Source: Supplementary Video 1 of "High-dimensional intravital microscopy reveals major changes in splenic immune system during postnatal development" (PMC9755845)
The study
The authors use multi-channel confocal intravital microscopy in anaesthetised C57BL/6 mice to image the spleen's immune cells and vessels at different postnatal ages and during malaria infection.

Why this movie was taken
It is part of the basic description of how the spleen's blood circulation looks in a live animal under the confocal microscope. The spleen was surgically exposed, and FITC-conjugated albumin, a tracer carried in plasma, was injected intravenously as a bolus right after recording began. Blue is tissue autofluorescence; green is FITC-albumin. Single field of view, acquired with a resonant scanner. The printed clock (h:min:s) runs from about 0.1 s to 9 min 58.9 s; the exact moment of injection is not marked. Scale bar 100 µm. The age of this mouse and the focal depth are not stated, and no structures are labelled in the frames. Many file frames are repeats.

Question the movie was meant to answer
After the injection, when and where does the albumin signal appear in the field, and how does its distribution change over time?

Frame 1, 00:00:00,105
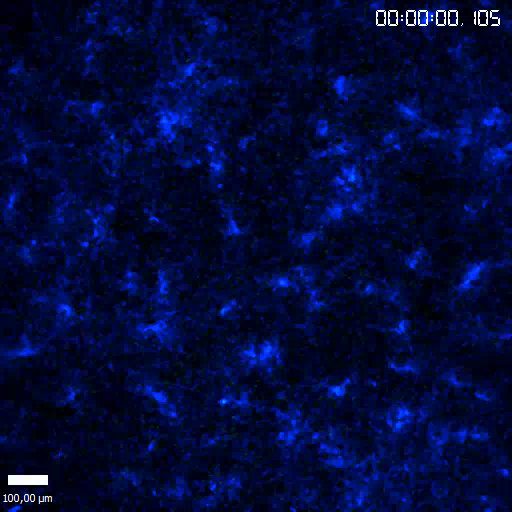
The spleen filters blood, and this exposed, living organ is still perfused. Other work shows that arterial blood passes through central arterioles sheathed by lymphocyte-rich white pulp, and that much of it then leaves the arterial endings into the red pulp's cords, an open meshwork of reticular cells and macrophages. There macrophages inspect and remove aged or infected red cells, while the rest of the blood squeezes back into venous sinuses and pulp venules and drains to the splenic vein. Albumin stays largely in plasma, so labelling it asks when plasma reaches this tissue, whether it first follows discrete vessels or spreads through the meshwork, and whether it later clears or is retained.

At this moment no tracer has visibly arrived. The FITC-albumin channel is essentially empty, so plasma paths cannot yet be told apart from tissue. Only autofluorescence marks the parenchyma, as irregular patches tens of micrometres across, scattered singly and in loose clusters over a field about 1.3 mm wide. These are probably macrophages, or groups of them, holding pigment such as lipofuscin from digested red cells, although stromal fibres could contribute. The dark areas between them could be vessels, cords or white pulp; autofluorescence alone cannot decide.

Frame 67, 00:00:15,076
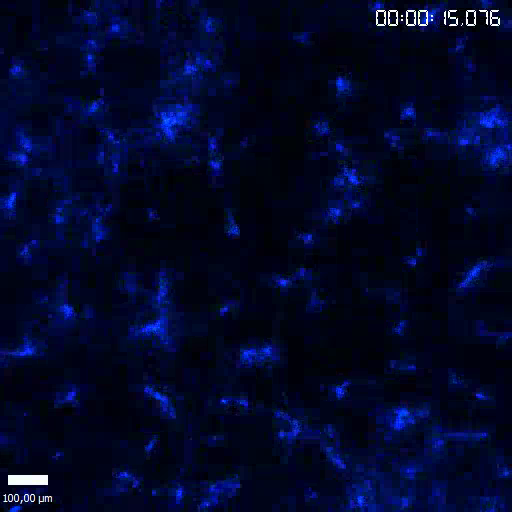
Labelled plasma has still not visibly reached this part of the spleen: after 15 s the FITC-albumin channel remains essentially empty, with no vessel outlined and no diffuse rise in the parenchyma. In mice, an intravenous bolus generally reaches the abdominal organs within several seconds, so the injection was probably given some way into the recording or is still in transit. Because its moment is not marked, this delay cannot be read as slow splenic flow.

The autofluorescent patches hold their positions relative to one another throughout, which argues against cells carried in the blood and fits resident, pigment-laden macrophages or fixed stroma. It also shows that breathing and pulse barely displace the tissue, so a later albumin signal can be assigned to fixed sites. The fainter haze between patches is weaker now, but video compression or slight defocus could explain this, so it is not evidence of a tissue response.

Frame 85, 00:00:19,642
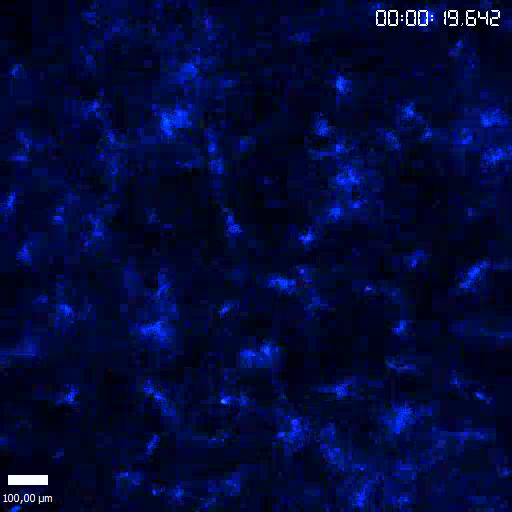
Labelled plasma has still not visibly entered this part of the spleen by 19.6 s. The FITC-albumin channel stays essentially empty, with no arteriole, sinus or cord space filling. Circulation continues unseen, because unlabelled plasma gives no contrast, so the interval only extends the pre-arrival baseline and says nothing about flow speed.

The pigment-laden cells or stromal fibres keep their arrangement, with only small changes in outline and brightness. The faint parenchymal haze has partly returned, rising between about 17 and 18.5 s across much of the field. Because it rises in the autofluorescence channel without a matching FITC signal, and nearly everywhere at once rather than along a vessel, it is not evidence of tracer arriving. A slight focal shift or video compression is more likely, and its return supports the earlier decision not to read its fading as a tissue response.

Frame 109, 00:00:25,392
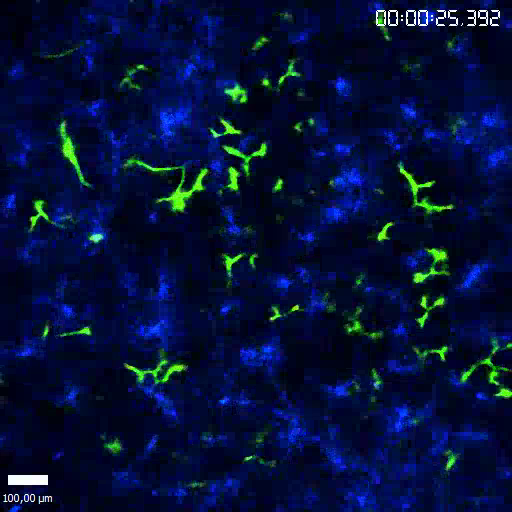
Labelled plasma has now reached this part of the spleen, entering through discrete, branched channels rather than across the whole meshwork at once. Albumin is essentially absent at 20.8 s. By 21.9 s it outlines a few thin segments in widely separated places, and by 23.1 s many more Y-shaped branches and tufts have filled. This near-simultaneous arrival suggests parallel feeding from upstream arteries. The channels are probably terminal arterioles and their branches, appearing as isolated pieces because the optical section cuts through a three-dimensional tree; early-filling capillaries or sinuses remain possible.

After 23 s the established branches mainly brighten and broaden, while fainter segments continue to appear. Rising tracer concentration and detector saturation could explain the broadening, as could plasma beginning to spill from open endings into adjacent cords. The surrounding parenchyma still shows no general FITC rise, so most of the cord space here has not visibly filled. The autofluorescent patches stay in place and mostly lie outside the filled channels, consistent with resident cells or stroma.

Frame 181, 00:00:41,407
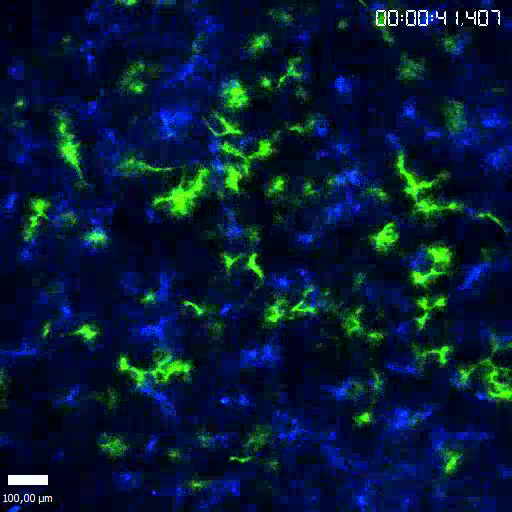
Labelled plasma is now probably leaving the narrow channels and spreading into the spaces around them, as expected where arterial endings open into red-pulp cords. Sharp branches become wider, ragged patches. A crescent-shaped profile beside the branched vessel on the right swells into a blob about 70 µm across, mostly by 33 s, with slower change afterwards. Meanwhile, some thin segments, including the link into the large left-centre tuft, fade as the neighbouring patches grow. Brightening or detector saturation alone should not produce that contrast, so spillover now looks more likely than it did at 25 s. The fading stems suggest that the concentrated first pass has moved on while albumin lingers in slower spaces; filling of small sinuses remains possible.

A few new thin segments also appear, through late filling or a slight focal shift, which could also explain some losses. Large areas between patches remain nearly tracer-free, so spread is still local: those regions may be white pulp or cords not yet reached.

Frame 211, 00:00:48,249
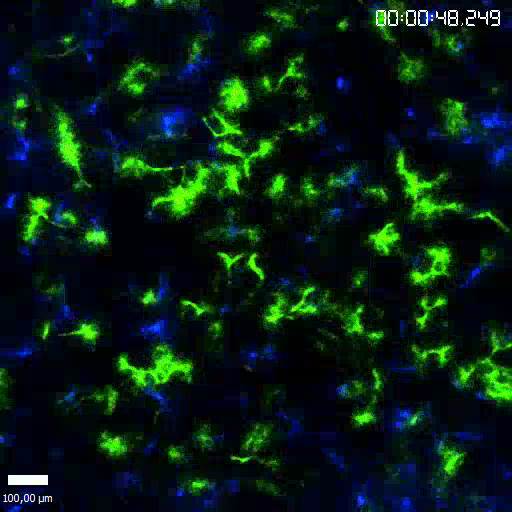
Labelled plasma still occupies the same channels and patches about 25 s after arrival, with no advance into the large tracer-free areas between them. Within that pattern, albumin dims across the field around 44.8 s, then brightens past its 41 s level by 48 s, filling out faint patches such as the ring-like profile at upper left. A recirculating pulse could raise plasma tracer again, but autofluorescence changes the opposite way, its haze rising as FITC dims and falling as FITC brightens. Blood flow alone would not explain that, so a small focal shift or a signal-level change is more likely, and true accumulation needs a rise that lasts.

Thin branches, including the central Y-shaped pair and part of the link to the left-centre tuft, sharpen again. This weakens my reading at 41 s that fading stems meant the concentrated first pass had moved on; these vessels probably still carry labelled plasma. Local spillover into cords remains plausible, but this interval does not strengthen it.

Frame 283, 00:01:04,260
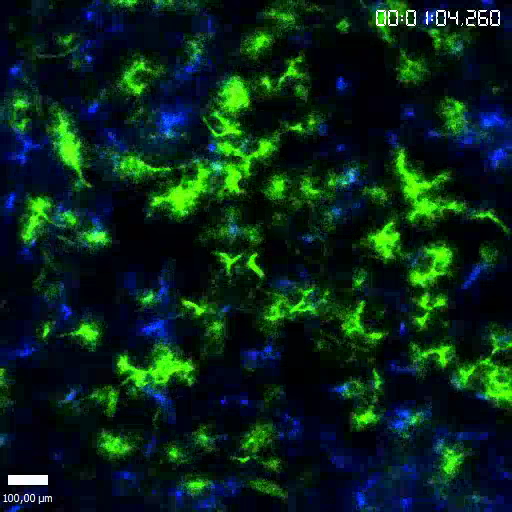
Albumin-labelled plasma seems to be seeping slowly outward from sites it already occupied, rather than opening a new set of vessels. Between 48 and 64 s, many patches gain grainy, soft-edged margins, including the large left-centre tuft and the ring-like profile on the right. Faint FITC haze also appears beside filled sites at far left and below the central Y-shaped pair. The gain is gradual and mostly sustained, and autofluorescence does not fall in return as it did at 48 s, so local accumulation is now better supported. The Y-shaped pair stays narrow while neighbouring patches spread, which fits closed vessel walls holding plasma upstream and open endings releasing it into cords, although sinus filling or out-of-focus signal could look similar.

The link to the left-centre tuft sharpens near 60 s and fades by 64 s, so its visibility probably tracks focus more than flow. Large areas still show little tracer, leaving white pulp or slowly reached cords as possibilities; no general washout is visible.

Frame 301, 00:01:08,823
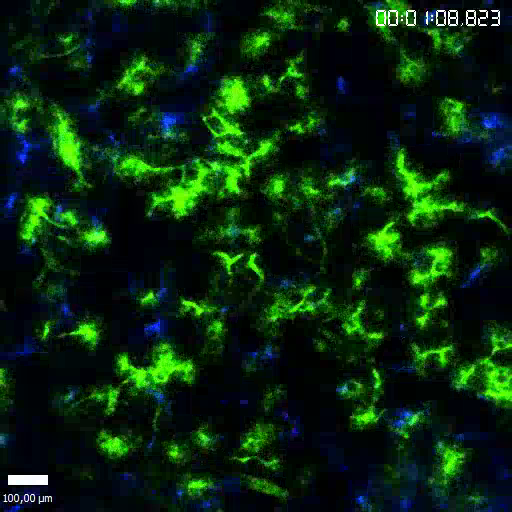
Albumin-labelled plasma stays in the same vessels and patches over these 4.5 s, with no advancing front and no washout. FITC softens slightly around 65–66.5 s while the autofluorescent haze rises, then sharpens by 68.8 s as the haze falls. This repeats the opposing change seen near 45–48 s, so a small focal shift is again likelier than a pulse of tracer.

The sharper view adds structural detail. The thin link reaches the left-centre tuft again, and fine strands there enclose small dark gaps. Part of this patch therefore seems to be a network of plasma channels around unlabelled cells, probably small sinuses or cord spaces, rather than one uniform pool. Some margins that looked grainy at 64 s, such as those of the ring-like profile on the right, are crisper now, so I put outward seepage too strongly there; defocus probably contributed. Large regions still carry little tracer, so distribution remains patchy about 45 s after arrival.

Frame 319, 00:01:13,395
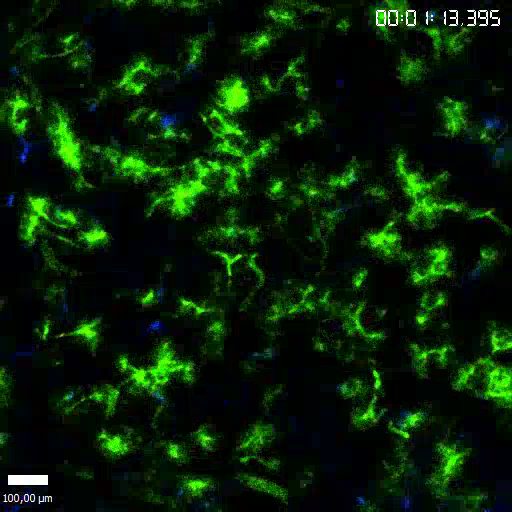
Albumin-labelled plasma still fills the same vessels and patches about 50 s after arrival, with neither an advancing front nor a convincing washout. The Y-shaped pair now shows longer stems running away from its forks, and a faint tail continues from the neighbouring branch. These traces were already dimly present at 68.8 s and sharpen mostly by 71 s, so they are probably perfused vessels coming into the optical section rather than newly filled ones.

Autofluorescence falls steadily across the field, while several FITC patches, including the left-centre tuft, become slightly dimmer and grainier. Resident macrophages or stroma would not vanish together within 5 s, so a slow axial drift is the likelier cause, and the FITC dimming cannot be read as clearance. My note at 15 s was too broad: the tissue's stability holds within the plane, not in depth. Large tracer-free areas persist, so plasma access at these depths still looks local.

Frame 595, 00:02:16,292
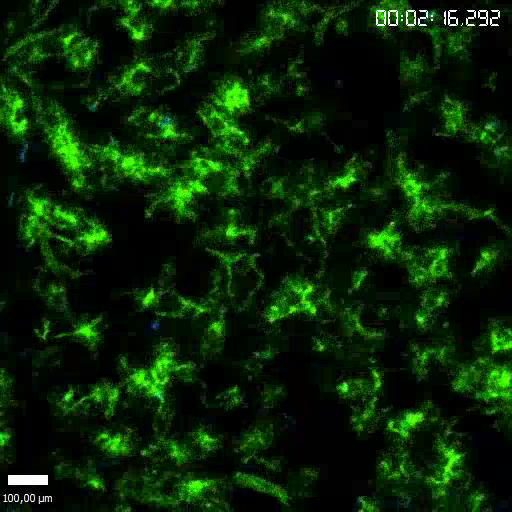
Albumin-labelled plasma is spreading out of the first vessels and patches into the tissue between them. Between 98 and 136 s a faint FITC mesh extends between patches, most clearly at upper left and centre, and the share of the field that clearly carries tracer grows from roughly 28 to 38%. This fits plasma entering cords or small sinuses. Meanwhile the patch below and to the right of the Y-shaped pair changes from bright strands into a broad, grainy mass.

A separate event, between about 94 and 98 s, lowers FITC by roughly a quarter in every part of the field while vessels and patches keep their places. The Y-shaped pair dims with it. So uniform a loss fits a change in signal level better than tracer washing out, although longer vessel stems suggest that depth also shifts slightly.

FITC is also rising at autofluorescent sites that had none at 48 s. Mouse red-pulp macrophages are known for intense autofluorescence (PMC4585205), so these sites may be macrophages, but plasma lying around them would look the same. Several large areas remain nearly tracer-free almost two minutes after arrival.

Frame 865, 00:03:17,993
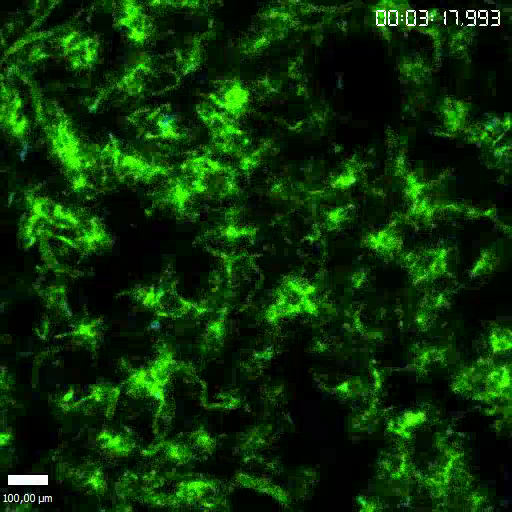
Albumin-labelled plasma keeps moving into the tissue between the early patches, while the early channels themselves hold nearly steady. Between 2:16 and 3:18 the tracer-bearing share of the field grows from roughly 38 to 51%. FITC at the initially tracer-free autofluorescent sites brightens by about three quarters, whereas the channels that filled first gain only about 5%. Recirculating plasma that still feeds slow cord spaces or small sinuses would explain this, so supply and drainage are not yet balanced there. Macrophages at the autofluorescent sites could also be taking up albumin.

The Y-shaped pair stays readable throughout. Haze gathering around it lowers its contrast without emptying it, so these vessels still carry labelled plasma. Long smooth vessels sharpen at upper left, and a hook-shaped segment below centre becomes continuous; they could be filling late or entering the section through a slight change in depth.

The largest tracer-poor areas keep roughly the same borders while neighbouring tissue fills. This favours regions with little plasma space at this depth, perhaps white pulp, over cords merely waiting to fill, but no lymphocyte marker confirms that.

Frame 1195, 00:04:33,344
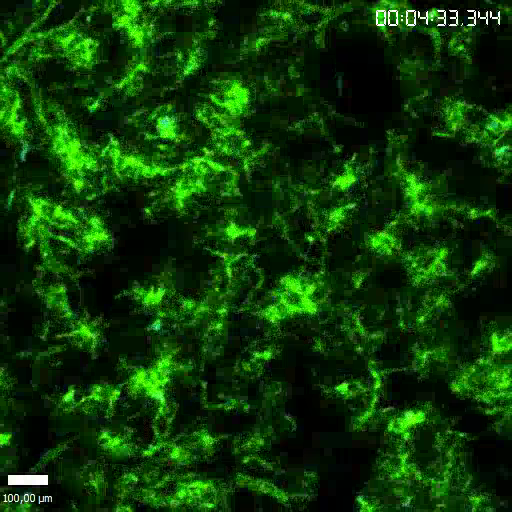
Albumin continues to redistribute more than four minutes after arrival: the early channels and patches are level, but the tissue around them is still filling. Between 3:18 and 4:33 the channels that filled first change by only about 1%, while FITC at the initially tracer-free autofluorescent sites rises by nearly half and the tracer-bearing share of the field grows from roughly 51 to 62%. A general rise in signal level would have brightened the early channels too. Slow entry into cord spaces fits best, with retention or uptake by macrophages possible at the autofluorescent sites; the rounded upper-left one brightens by about a quarter.

Individual vessels change in different directions. The hook-shaped segment breaks up, while a vessel to its right becomes longer and more continuous. Such exchanges fit small depth shifts or intermittent flow. The central Y-shaped fork stays visible and brightens slightly, so it remains perfused.

Several patches fill out into more uniform masses, consistent with plasma entering their smaller spaces. The largest tracer-poor areas gain very little and keep their borders.

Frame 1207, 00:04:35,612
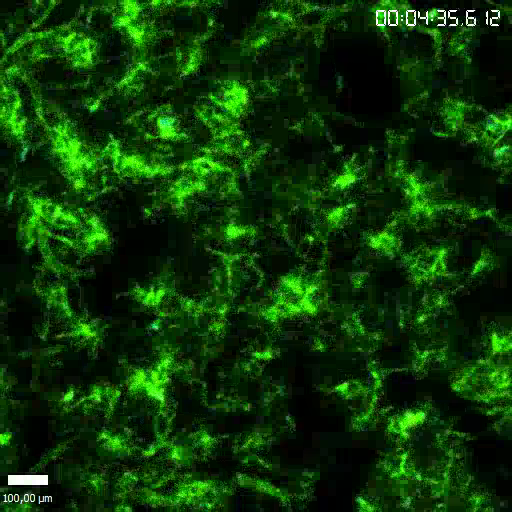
Plasma tracer stays in the same near-steady distribution over these 2.3 s, with no advancing front, washout or new site of filling. Blood may still be moving quickly through these vessels: once incoming and outgoing plasma carry similar amounts of albumin, flow no longer changes the signal, so this stability does not mean stasis.

The larger patches and tracer-poor areas keep their outlines, while several narrow vessels lose contrast together. The remnant of the hook-shaped segment below centre breaks into faint fragments, the curved vessel to its right becomes thinner and grainier, and the long vessels at upper left soften slightly. Because these sites are far apart, a small shift in depth or video compression is likelier than simultaneous vessel closure. The central fork remains recognisable, though grainier, which supports continued plasma filling there. The autofluorescent sites barely change, adding no evidence for macrophage uptake of albumin.

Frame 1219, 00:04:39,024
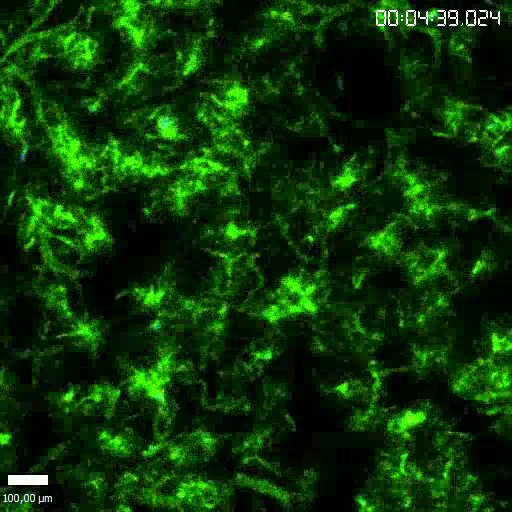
Plasma tracer still fills the same vessels and patches about four and a quarter minutes after arrival, with no net filling or washout over these 3.4 s. FITC dims across the field at 36.8 s and largely recovers by 39.0 s, while patches and tracer-poor areas keep their outlines. Albumin held in slow cord spaces could hardly drain and refill everywhere within about two seconds, so a brief focal or signal-level change is much likelier than a circulatory pulse.

Individual vessels again change in different directions: the long vessels at upper left and an oblique one near the bottom centre become clearer, whereas the curved vessel below and right of centre loses its lower part. The upper-left recovery supports my earlier view that their softening was not vessel closure. A small depth shift best explains this mixture, although local intermittent flow remains possible in the curved vessel. Autofluorescent sites stay fixed, and nothing here indicates macrophage uptake.

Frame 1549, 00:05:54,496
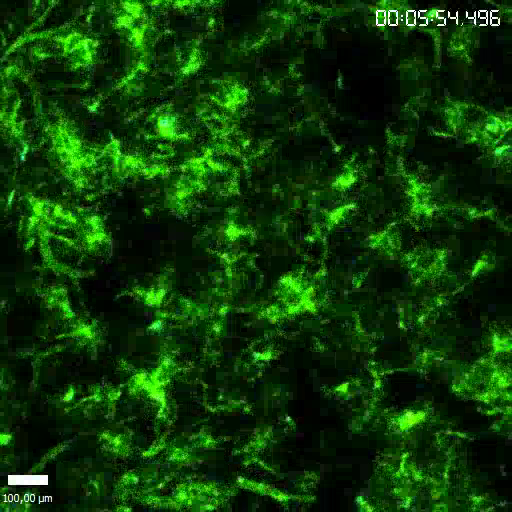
Albumin is slowly shifting from the early-filled patches toward the autofluorescent sites about five and a half minutes after arrival. Between 4:39 and 5:54 FITC at those initially tracer-free sites rises by about a quarter, and roughly half of them now stand out clearly from their surroundings, against about one in twenty expected by chance. The channels that filled first dim by about 4%, and the bright upper-centre patch by about a tenth. Macrophages retaining or taking up albumin would explain the gain, as would slow plasma collecting in the cords around them.

Slender autofluorescent structures at far left also overlap more FITC; their shape suggests stromal fibres with adjacent plasma, though elongated macrophages remain possible.

In a separate cluster at the left edge, a curved lower channel becomes more continuous around a largely tracer-free core, probably plasma spaces bordering unlabelled tissue. The central fork keeps its brightness. A smooth vessel sharpens at lower left while the curved one below and right of centre fades, so a small depth shift or changing local flow remains possible. The largest tracer-poor areas still barely fill, favouring low plasma access over mere delay.

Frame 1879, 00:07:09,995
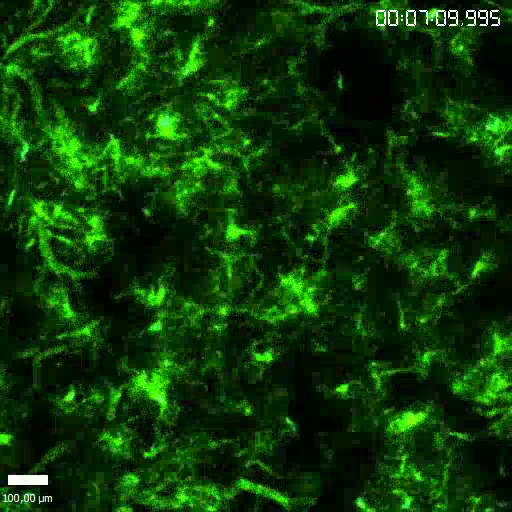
Albumin keeps shifting away from several early-filled patches nearly seven minutes after arrival. Between 5:54 and 7:10 the upper-centre patch loses about a quarter of its FITC brightness, and the early tuft at upper left and branch at right each lose more than a tenth. Over the same time the initially tracer-free autofluorescent sites gain another tenth, with the rounded upper-left one growing fuller. A general change in signal or bleaching alone would not dim one set while brightening the other. Plasma tracer falling in the faster spaces while albumin stays in or beside resident macrophages would, although a change in depth could contribute.

Some vessels strengthen instead. The curved channel in the left-edge cluster brightens into a nearly continuous arc around a tracer-poor core, long vessels at upper left sharpen, and a thin branched one appears along the upper edge. They may be receiving more labelled plasma or moving into the section. The central fork changes little and remains perfused.

The rounded tracer-poor area at upper right keeps its border, which fits white pulp or another region with little plasma space.

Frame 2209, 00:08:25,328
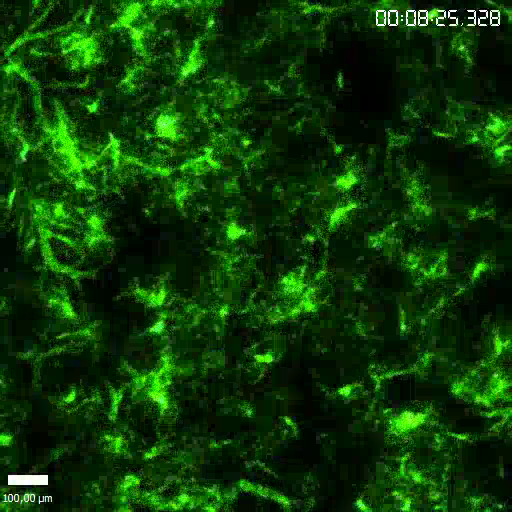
Albumin continues to leave several early-filled patches about eight minutes after arrival, while the autofluorescent sites level off. Between 7:10 and 8:25 the upper-centre patch and the branch at right each lose about a quarter of their FITC brightness; the autofluorescent sites change by only about 3%. They are probably near their maximum, with uptake, retention or exchange with slow local plasma all still possible.

At upper left, a curved vessel sharpens from about 7:48 and runs toward a long, bright streak. To the right of that streak, a grainy band resolves by 8:25 into thin segments between an angular body and a Y-shaped one. Both bodies lie over or beside patches that were autofluorescent before tracer arrived, so they are probably macrophages or stroma bearing or bordered by albumin rather than vessels. The thin segments could still be small vessels.

The tissue moves sideways by only one to two micrometres, but the central fork blurs and the left-edge cluster loses some upper strands while its lower arc persists, so slight movement in depth is possible. The largest tracer-poor areas remain almost unfilled, again suggesting little accessible plasma space.

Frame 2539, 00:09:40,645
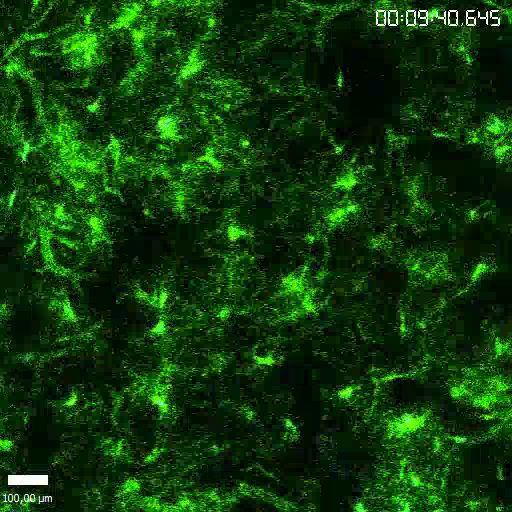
Albumin persists longest at the autofluorescent sites more than nine minutes after arrival. Between 8:25 and 9:40 the channels that filled first lose nearly a fifth of their FITC brightness, and the large early tuft at lower left about a third, while the autofluorescent sites as a group lose only about 3%. Bleaching by itself should affect both. Macrophages holding albumin, or plasma turning over slowly beside them, would explain the difference; the earlier-filled vessels and patches probably exchange their plasma faster.

Signal grain rises abruptly at about 8:46 across the field with little change in mean brightness. This is a change in recording quality, and it accounts for part of the lost definition of thin vessels, including the segments between the angular and Y-shaped bodies. The bright upper-left streak then broadens into a diffuse patch, and the oblique vessel near the bottom centre is faint by 9:40. The tissue shifts about three micrometres sideways, so focus may also contribute. The left-edge arc survives less sharply.

The largest tracer-poor areas still do not visibly fill, consistent with little accessible plasma space, possibly white pulp.

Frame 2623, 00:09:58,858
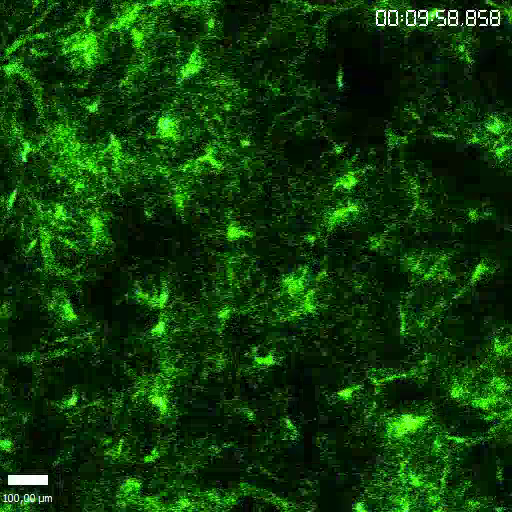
Albumin remains most distinct at the compact autofluorescent sites at the end of the recording, about nine and a half minutes after arrival, with no new front of plasma. Over these last 18 s the early-filled channels dim by about 5% while the autofluorescent sites hold. The left-edge arc becomes fainter and more broken, and a thin strand below and right of centre, leading to one of these compact sites, looks more continuous; small movements or grain could account for both.

Over the whole movie, plasma entered first through discrete branched channels, most of them filling within about two seconds, and then occupied surrounding spaces over minutes. Early patches later lost much of their tracer, while FITC rose and stayed at sites that were autofluorescent before tracer arrived. Those sites may be macrophages retaining albumin, but nearby slow plasma cannot be separated from uptake. Exchange with cords or small sinuses probably explains the wider spread; changes in depth and signal level prevent measuring its true rate. The largest tracer-poor areas never visibly filled, so they probably contain little accessible plasma space here, perhaps white pulp.

